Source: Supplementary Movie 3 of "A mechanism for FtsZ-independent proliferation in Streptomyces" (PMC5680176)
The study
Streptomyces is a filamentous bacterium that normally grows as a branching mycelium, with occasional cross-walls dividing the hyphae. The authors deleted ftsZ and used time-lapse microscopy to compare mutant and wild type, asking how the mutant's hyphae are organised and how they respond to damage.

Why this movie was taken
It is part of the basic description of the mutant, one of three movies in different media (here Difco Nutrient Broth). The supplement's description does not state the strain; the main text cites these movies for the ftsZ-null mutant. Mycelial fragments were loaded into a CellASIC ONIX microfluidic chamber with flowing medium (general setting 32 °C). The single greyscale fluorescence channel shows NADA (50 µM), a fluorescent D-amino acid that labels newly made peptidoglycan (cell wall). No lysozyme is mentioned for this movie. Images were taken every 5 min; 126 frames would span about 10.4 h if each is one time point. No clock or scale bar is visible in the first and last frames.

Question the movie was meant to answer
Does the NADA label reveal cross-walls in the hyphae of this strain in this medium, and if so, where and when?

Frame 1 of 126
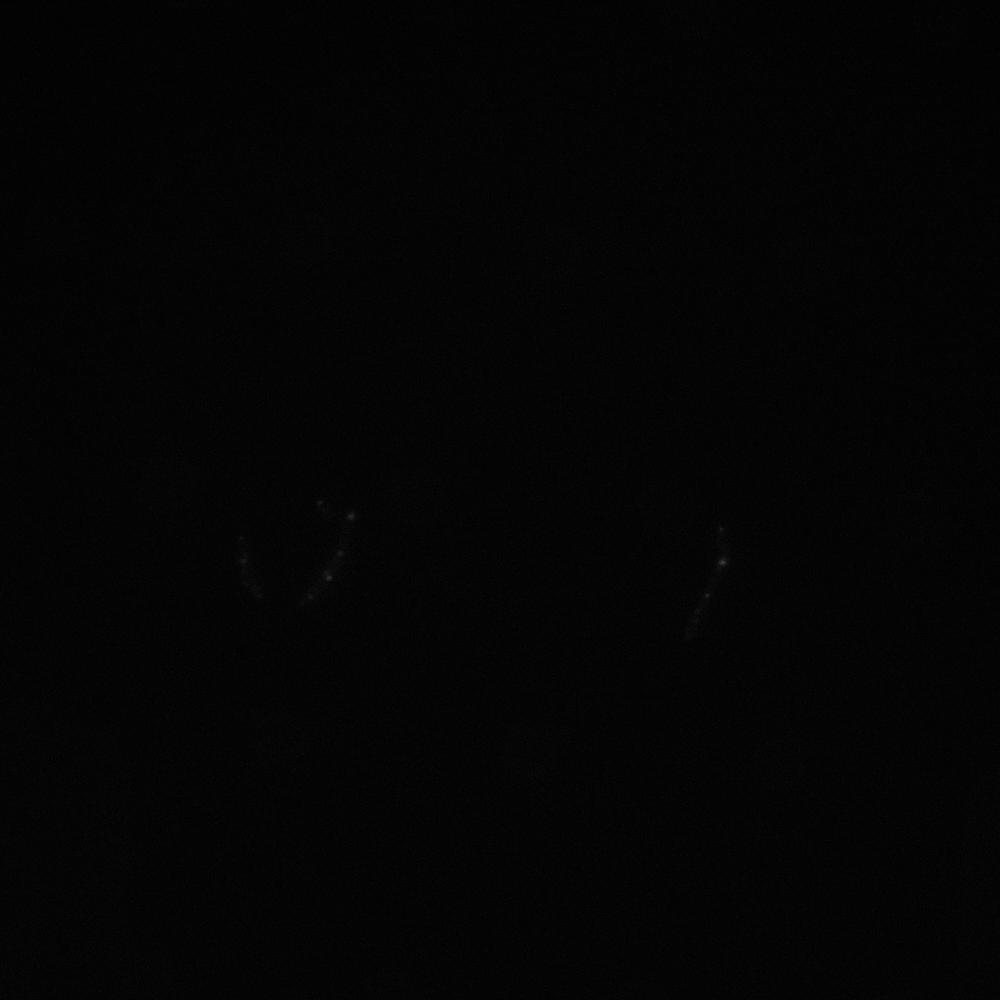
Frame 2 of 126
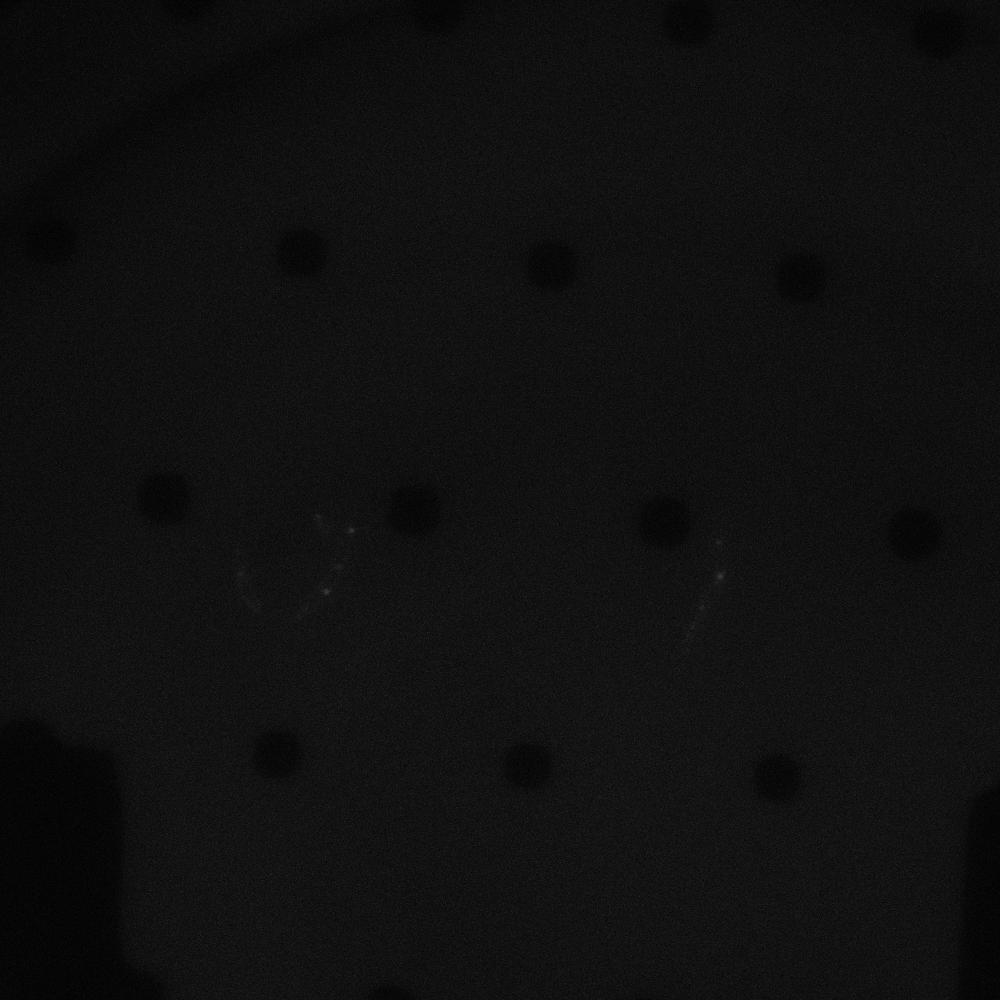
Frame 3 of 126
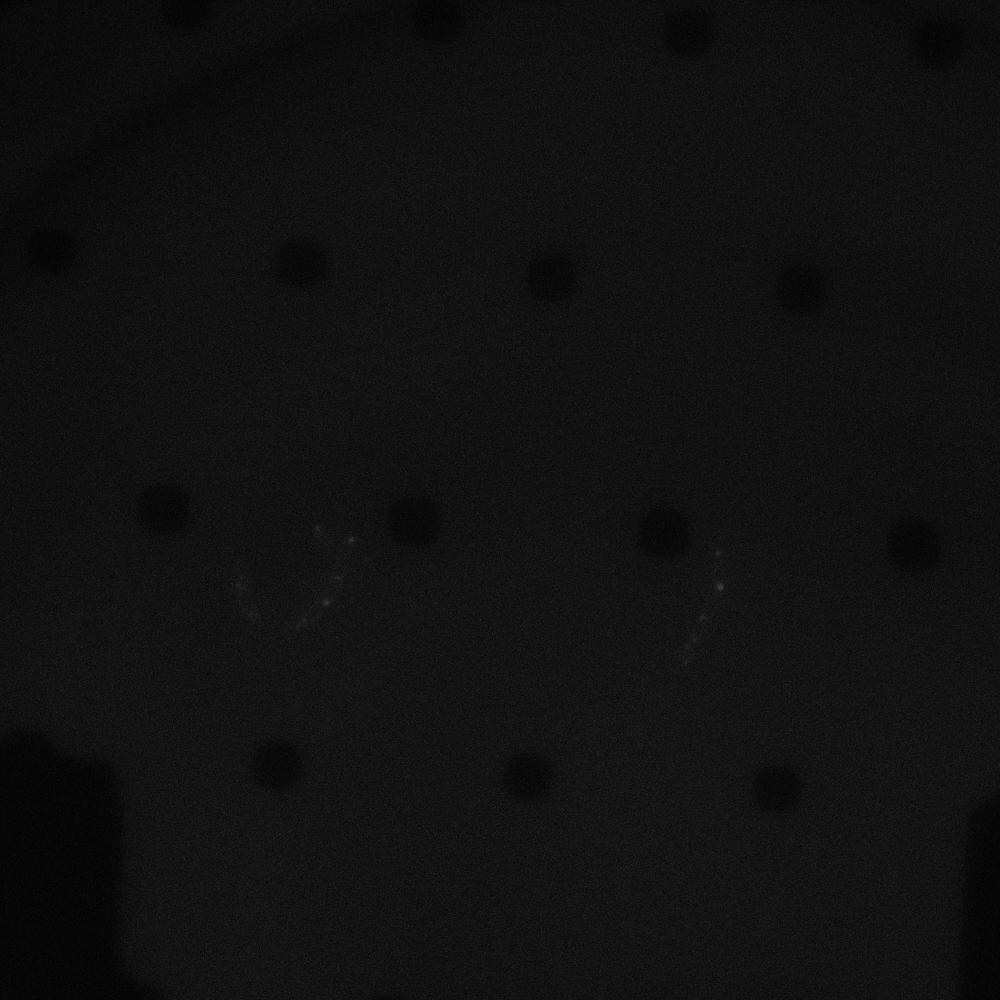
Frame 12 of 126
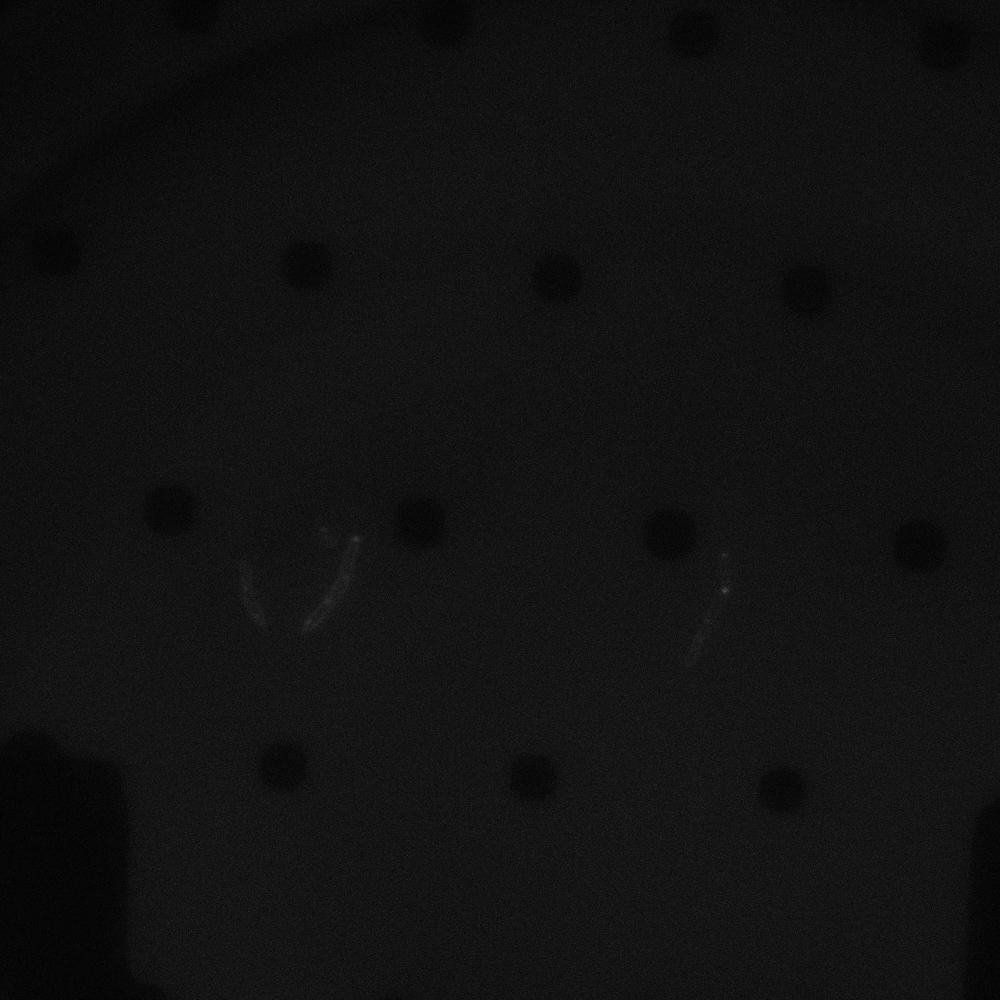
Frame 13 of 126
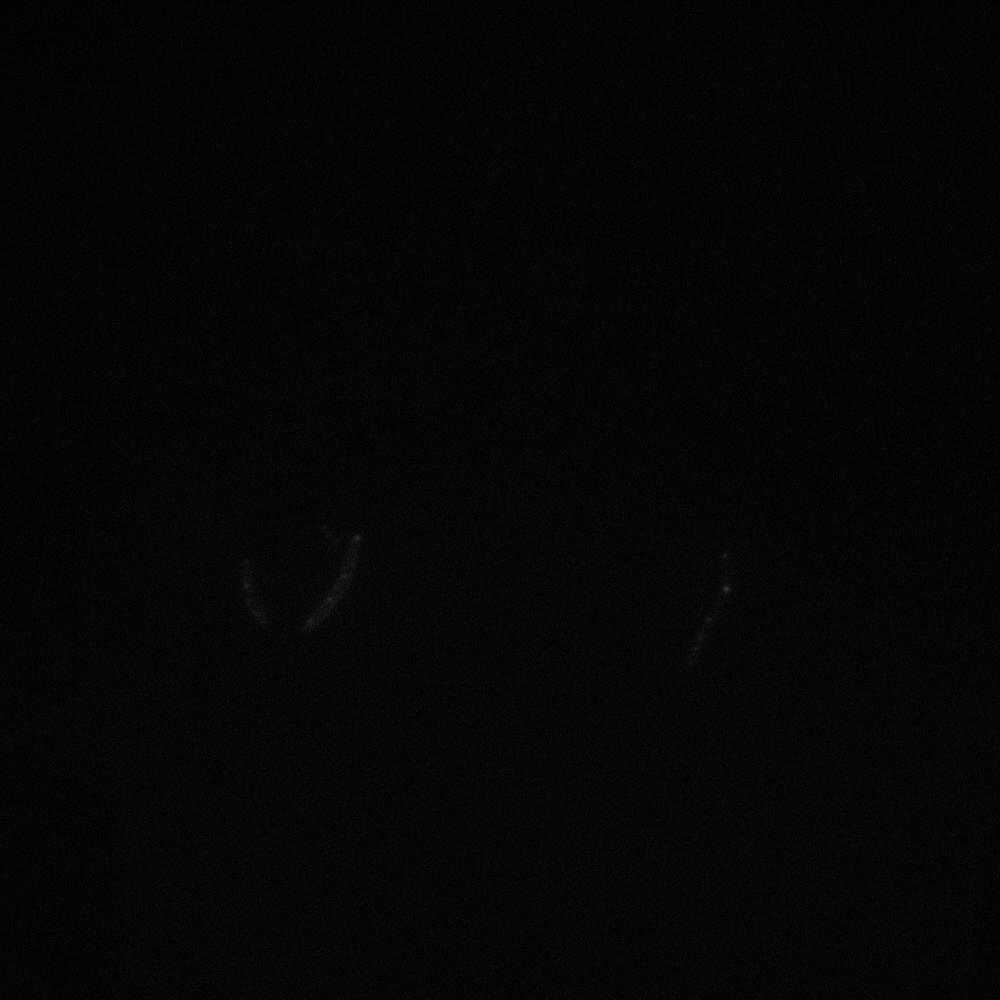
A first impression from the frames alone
The bright central loop may be a fourth mycelial fragment that revived late, rather than a bud of the main mycelium. Seen: a faint hook-shaped object lies against the upper part of the longest fragment from frame 1 until at least about frame 68. The earlier notes did not follow it. A small bright spot appears near the same position relative to the pillars by about frames 90-103. It becomes a compact loop with paired edges and brightens to frame 126, far above the adjacent mycelial hyphae and closer to the shorter neighbour's cluster. Inference: the hook could be a broken stub or separate damaged fragment that restarted wall synthesis after hours of dormancy, with the same high-label behaviour as the shorter neighbour. That would explain why one small element of an otherwise evenly labelled mycelium is so bright. Continuity is not secure, because a mycelial branch also emerges near this site around frames 72-78 and hyphae then cover it.

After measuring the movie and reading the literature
A tiny separate fragment probably starts growing late
In one movie, a tiny, almost unlabelled scrap of bacterial filament beside a growing colony probably restarted wall building roughly six to eight hours into the recording and became the small bright loop later seen among the hyphae, a loop that moves as if it is not rigidly joined to them.

The question was whether a bright loop in the crowded centre of this ftsZ-null mycelium is a bud of the main mycelium or a separate fragment that woke late. A separate fragment is favoured at about 70%, from one object in one movie; 0 of 5 other movies repeat it.

The result against comes first. A spot appears where the hook and a hypha touch at frames 55-58, and it looked like the moment of waking. Adding the hook's signal before contact to that of the old wall predicts an excess of 35-38 grey levels; the spot measures 30-37 at frames 56-68. Overlap explains it. Brightness passes the sum only from about frame 70, and until about 92 the base of a new branch may contribute. An attempt to measure the hook body swinging about the spot failed because branch light swamped it. Phase contrast and a z-stack do not exist for this field.

What is seen is still substantial. The hook is a real body, well above noise, separated by a gap from the long fragment through about frame 44. The spot at its near end can be followed by eye through a two-lobed object to an arch with two side walls by frames 95-104, although the automatic tracker swapped targets on the way. From frame 100 to 126 the loop doubles in area and reaches 2.4 times the brightness of nearby hyphae.

The strongest evidence is mechanical. Between frames 119 and 120 the loop jumps 25 px down and 9 px sideways. Six of seven control patches move 2 px; the seventh lies on the separate neighbouring fragment and moves 9. A rigidly attached bud should not do this, but a flexible tether or a bud broken off late is not excluded, and earlier the loop mostly moved with its surroundings. The short neighbour's lower pole offers a likeness: it relights at about frames 66-70 as a bright cap with dimming side walls.

Restart therefore falls between about 5.8 and 7.8 h, with growth secure only from 8.3 h. Dormancy, viability of the hook and the cause of the brightness are untested; D-amino-acid label can report remodelling rather than synthesis, at least in mycobacteria.

The nearest known work is the source paper itself: 128 of 632 fragments regrew within 12 h, often from poles. It uses this movie only for the absence of cross-walls. This is a probable new example of a known behaviour, of modest interest.

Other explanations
(1) Stalled bud of the main mycelium at the old/new wall boundary: about 20%. For: the spot abuts the hypha from frame 55; another bud emerges about 10 px away at frames 70-76; early spot brightness needs no hook growth; the loop mostly moves with neighbours at 101-112. Against: it does not elongate as a branch, it leaves the hyphal wall after about frame 92, and it jumps independently at 119-120. A flexible tether or later breakage is not excluded.
(2) Loop separate but not the hook, for example a piece shed by the short neighbour or debris: about 7%. Against: position is continuous by eye from frame 55 and no arrival is seen.
(3) Optical effect only: about 3%. Overlap does explain the spot before frame 70, but not a body that doubles in area, reaches 2.4 times nearby hyphae and jumps. An end-on or tilted orientation may add to the brightness.
(4) Splice or drift artefact at 119-120: excluded by the control patches.

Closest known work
PMC5680176 (source, opened) is the nearest: same strain and chamber, fragments restarting from poles within 12 h. Left as new here: one very small, late, bright example, with an estimated restart window.
PMC6262040 (opened at passages): germination delays of Streptomyces lividans spores in single-cell microfluidics; spores rather than damaged hyphae, no wall label.
PMC6191288 (opened at passages): in mycobacteria D-amino-acid probes chiefly report L,D-transpeptidase remodelling, and peripheral wall assembly rises strongly after wall damage; different organism.
PMC4990651 (opened at passages): fluorescent D-amino acids do not stain cross-walls in a Streptomyces ftsZ-null mutant; no fragment revival in the passages read.

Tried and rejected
Automatic DoG tracking alone: swapped targets at frames 68-80. My own first claim that the spot at 55-68 exceeded overlap: withdrawn after the summation test gave -5 to +1. Pivot as a measured result: withdrawn; the angular test was swamped by branch light, leaving only the visual impression. The branch emerging at frames 70-78 as the source of the loop: rejected, since it elongates leftwards while the spot stays below its base. Splice at 119-120: rejected. Movie 34's small oval body reviving: rejected, the thin hypha arises from the mycelium.

